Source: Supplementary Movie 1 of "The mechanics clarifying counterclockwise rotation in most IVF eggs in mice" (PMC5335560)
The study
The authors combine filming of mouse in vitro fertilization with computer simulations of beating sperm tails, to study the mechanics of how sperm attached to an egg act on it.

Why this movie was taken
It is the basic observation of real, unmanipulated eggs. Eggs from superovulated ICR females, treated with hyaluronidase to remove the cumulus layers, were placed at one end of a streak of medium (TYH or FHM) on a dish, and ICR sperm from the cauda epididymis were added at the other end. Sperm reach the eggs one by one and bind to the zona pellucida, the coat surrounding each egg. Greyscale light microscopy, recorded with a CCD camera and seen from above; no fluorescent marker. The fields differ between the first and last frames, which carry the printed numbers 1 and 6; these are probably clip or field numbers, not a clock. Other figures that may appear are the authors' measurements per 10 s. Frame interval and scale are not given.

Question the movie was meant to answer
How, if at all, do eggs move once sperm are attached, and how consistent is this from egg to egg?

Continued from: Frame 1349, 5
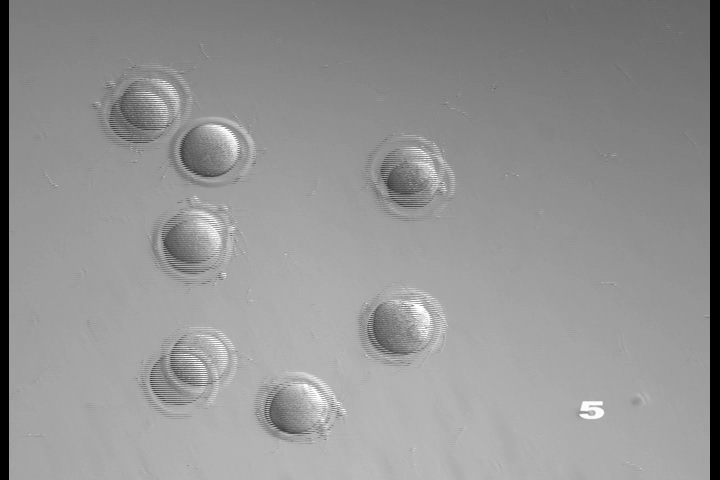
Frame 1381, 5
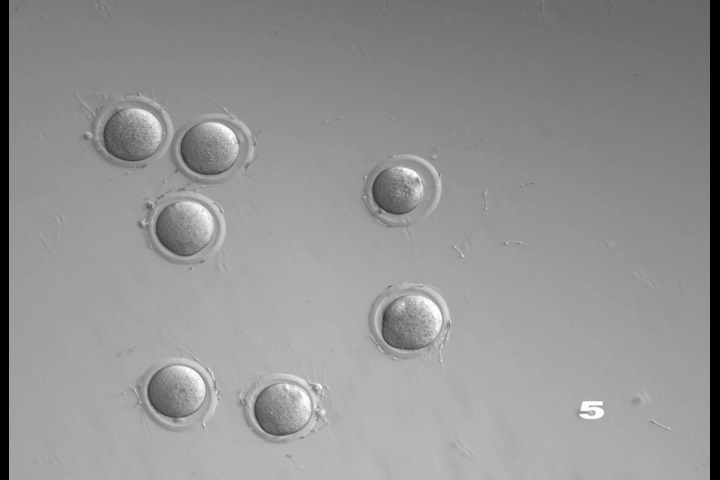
The bottom egg now turns counterclockwise, the reverse of its earlier spin, so my suggestion that each egg's tail arrangement sets its direction needs qualifying: the balance can change with time. Its outside bodies rise together along the right flank by about 30 degrees. Because its clockwise turning had stalled before the recording break, the torque probably passed through balance rather than flipping at once. Sperm may have bound, detached or changed tail orientation.

The others turn in the same sense but unequally. The egg below the top pair turns roughly a quarter turn or slightly more, its two outside bodies passing from top and upper right to the left, and closeness to the pair does not stop it. The lower right-hand egg's polar body and flattened face swing from upper right toward the left, about a quarter turn. The top egg pivots around its neighbour by about 15 degrees; the neighbour stays in place but turns just as far, as does the top egg's own coat, so the two rotate as a locked doublet.

Travel is slow and divergent: the lower-left and isolated eggs drift left and down, the bottom one left. Unequal spins still favour local driving over flow.

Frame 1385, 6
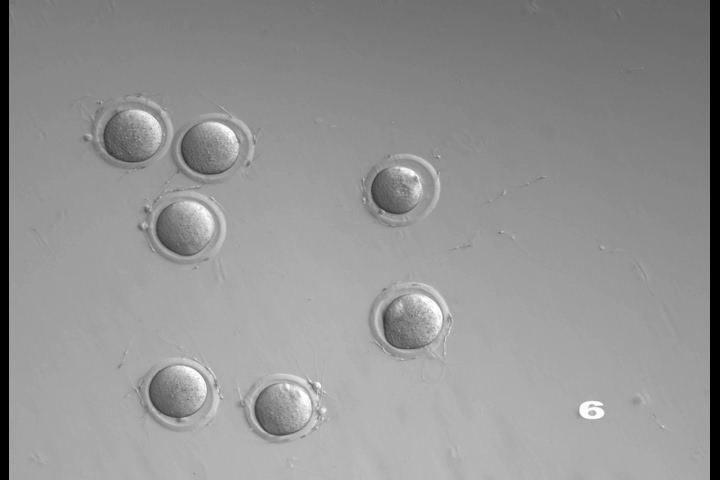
The bound sperm keep working, but over this short interval they turn the eggs by very unequal amounts, and the label changes to 6 while the same seven eggs carry on. This is not a held image: free sperm have moved on, and several attached tails are bent differently.

The egg below the top pair turns counterclockwise by about 5 to 8 degrees, its two outside bodies sinking together along the left flank. The lower right-hand egg turns a similar amount in the same sense, with sperm on the upper zona and the oocyte's flattened face shifting together, so coat and oocyte again move as a unit. The bottom egg, its partner in opposite spin earlier, turns only about 3 degrees in that sense despite a tuft of long tails, the isolated egg about as little, and the locked top pair barely at all.

None travels appreciably. Having living tails attached therefore does not by itself fix the turning rate; probably their net torque differs between eggs. The interval is too brief to test consistency further.

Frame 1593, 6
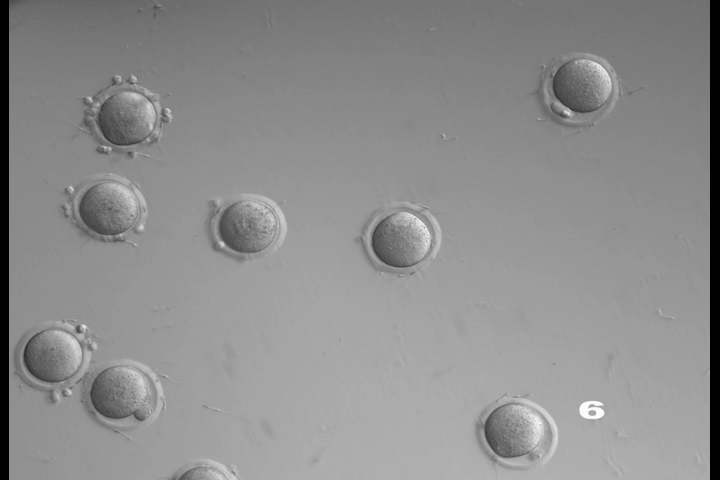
Bound sperm give most eggs in a new group sustained counterclockwise torque, but two turn the other way. The movie has cut to nine eggs, so the difference from the last group is not egg movement.

The upper-right egg's polar body and the right-central egg each make more than one counterclockwise turn, the lower-right egg about one, and the left egg below the bead-crowned one about two-thirds. The egg left of the right-central one instead steps clockwise, slowly and then faster, totalling about four-fifths of a turn. The upper egg crowned with many outside bodies also turns clockwise, by about a third of a turn, the whole crown moving together. Both lie among counterclockwise eggs, so a common swirl is a poor explanation; counterclockwise is the usual sense, but not a rule.

At lower left, two eggs meet almost zona to zona and neither turns much. Later they stay close and wheel counterclockwise together: the upper one is carried from above its partner round to its left, and both coats turn by about as much as the line between them. Close-range drag or tangled tails probably make them one body. Several left-hand eggs share a leftward drift, possibly weak flow, but the upper-right egg moves up and the lower-right one wavers, which favours local driving.

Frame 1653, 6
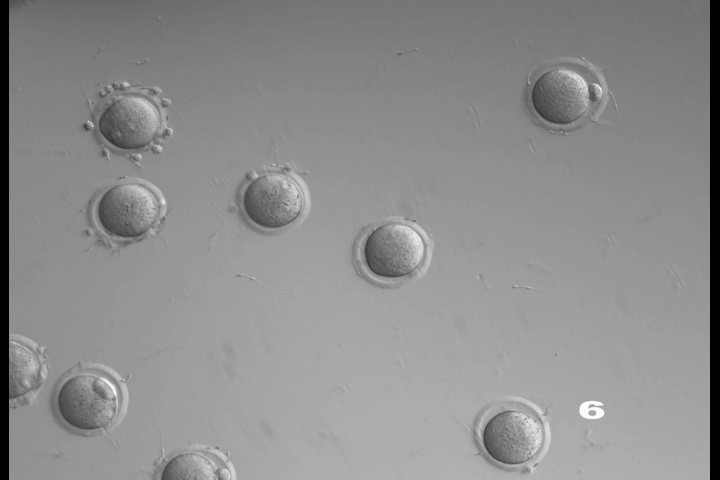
Both spin senses persist side by side. The left-central egg's outside bodies move together over its upper left, about 75 degrees clockwise, so its coat is really turning, and the crowned upper egg turns the same way by about 50 degrees. The left egg between them instead turns about 50 degrees counterclockwise, its outside bodies dropping on one flank and rising on the other. The upper-right egg's polar body sweeps from lower left under the cytoplasm to the right, roughly 130 degrees counterclockwise, and the right-central and lower-right eggs turn about as far. The lower-left egg's polar body rises in the same sense by more than its zona turns, about 40 degrees, and ends over the cytoplasm, which suggests added tilt.

Paths differ too: the left-central egg goes up and right by about half a diameter, while the close pair at lower left drifts left together by a similar amount, one partner leaving the field. Near-contact therefore does not prevent turning here. Local torque from each egg's tails explains this better than shared flow. A brief standstill midway also freezes free sperm, so it is a held image.

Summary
Mouse eggs cannot swim. Sperm tethered by their heads to the zona pellucida keep beating, and at this scale, where viscosity dominates, their summed pushes set the egg's motion. The printed numbers are probably clip labels, so no speeds can be given.

At 1, four eggs turned counterclockwise along separate paths; after a break, one rolled clockwise as a close neighbour circled it. At 2, three sperm-laden eggs turned counterclockwise, two of them looping as they went. At 3–4, one egg spun counterclockwise about three times while others turned slowly, once with rocking, and a fragmented egg turned clockwise late on. From late 4 into 5, three lightly loaded eggs turned counterclockwise, while the fourth went clockwise, stalled and reversed. In the next group (5 to early 6), one egg turned clockwise beside a counterclockwise neighbour, stalled, and ran counterclockwise after a break. At 6, two clockwise eggs lay among counterclockwise ones. Some near-touching pairs wheeled as one body. Opposite spins and diverging paths favour local driving by bound sperm, with weak flow perhaps adding drift.

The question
Largely answered for direction. Eggs with attached sperm rotate, usually while drifting. By my scoring, more than twenty turned mainly counterclockwise as viewed. Four clearly turned clockwise for a long stretch, two of them later reversing, and the fragmented egg did so in part. Spin sense is therefore mostly consistent but not a rule. Rate varies more than tenfold and does not simply follow sperm number; tilt axis and path vary widely.

The best evidence is the three-egg field at 2, the four-egg field at late 4–5, and the exceptions at 4, 5 and 6. That sperm cause the motion is inferred: there is no sperm-free or immotile-sperm control here. Cuts, held images and the missing time scale prevent measuring rates per second.

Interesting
1. The counterclockwise bias suggests that tail beating is chiral, perhaps expressed through the nearby dish. In other work, capacitated mouse sperm swim with a conserved clockwise path chirality that ZP2 contact abolishes (PMC9502204), so free-swimming handedness may not carry over directly. In a companion movie of oil-floated eggs, a chain of touching eggs wheels clockwise, which fits a role for which side of the egg the sperm push on. The bias is fairly sure here; its cause is a guess. Test: film in three dimensions, hold eggs away from surfaces, and compare sperm with altered beat handedness.

2. Two eggs changed spin sense, one of them in continuous view and both through a stall. Torque balance may drift as sperm bind, detach or reorient. The reversals are fairly sure; the trigger is unknown. Test: film continuously with labelled heads and tails, add or remove single sperm, and compare torque predicted from tail angles.

3. Oocyte and zona mostly turn as one despite the perivitelline space, and some close pairs turn as one doublet. The drive may therefore act on the coat, with viscous drag or contact carrying the cell along, and tangled tails or thin-gap drag linking neighbours. The coupling is fairly sure where markers exist on both parts; the mechanism is not. Test: track labelled zona and oolemma separately, use empty zonae with sperm, and pull pairs apart.

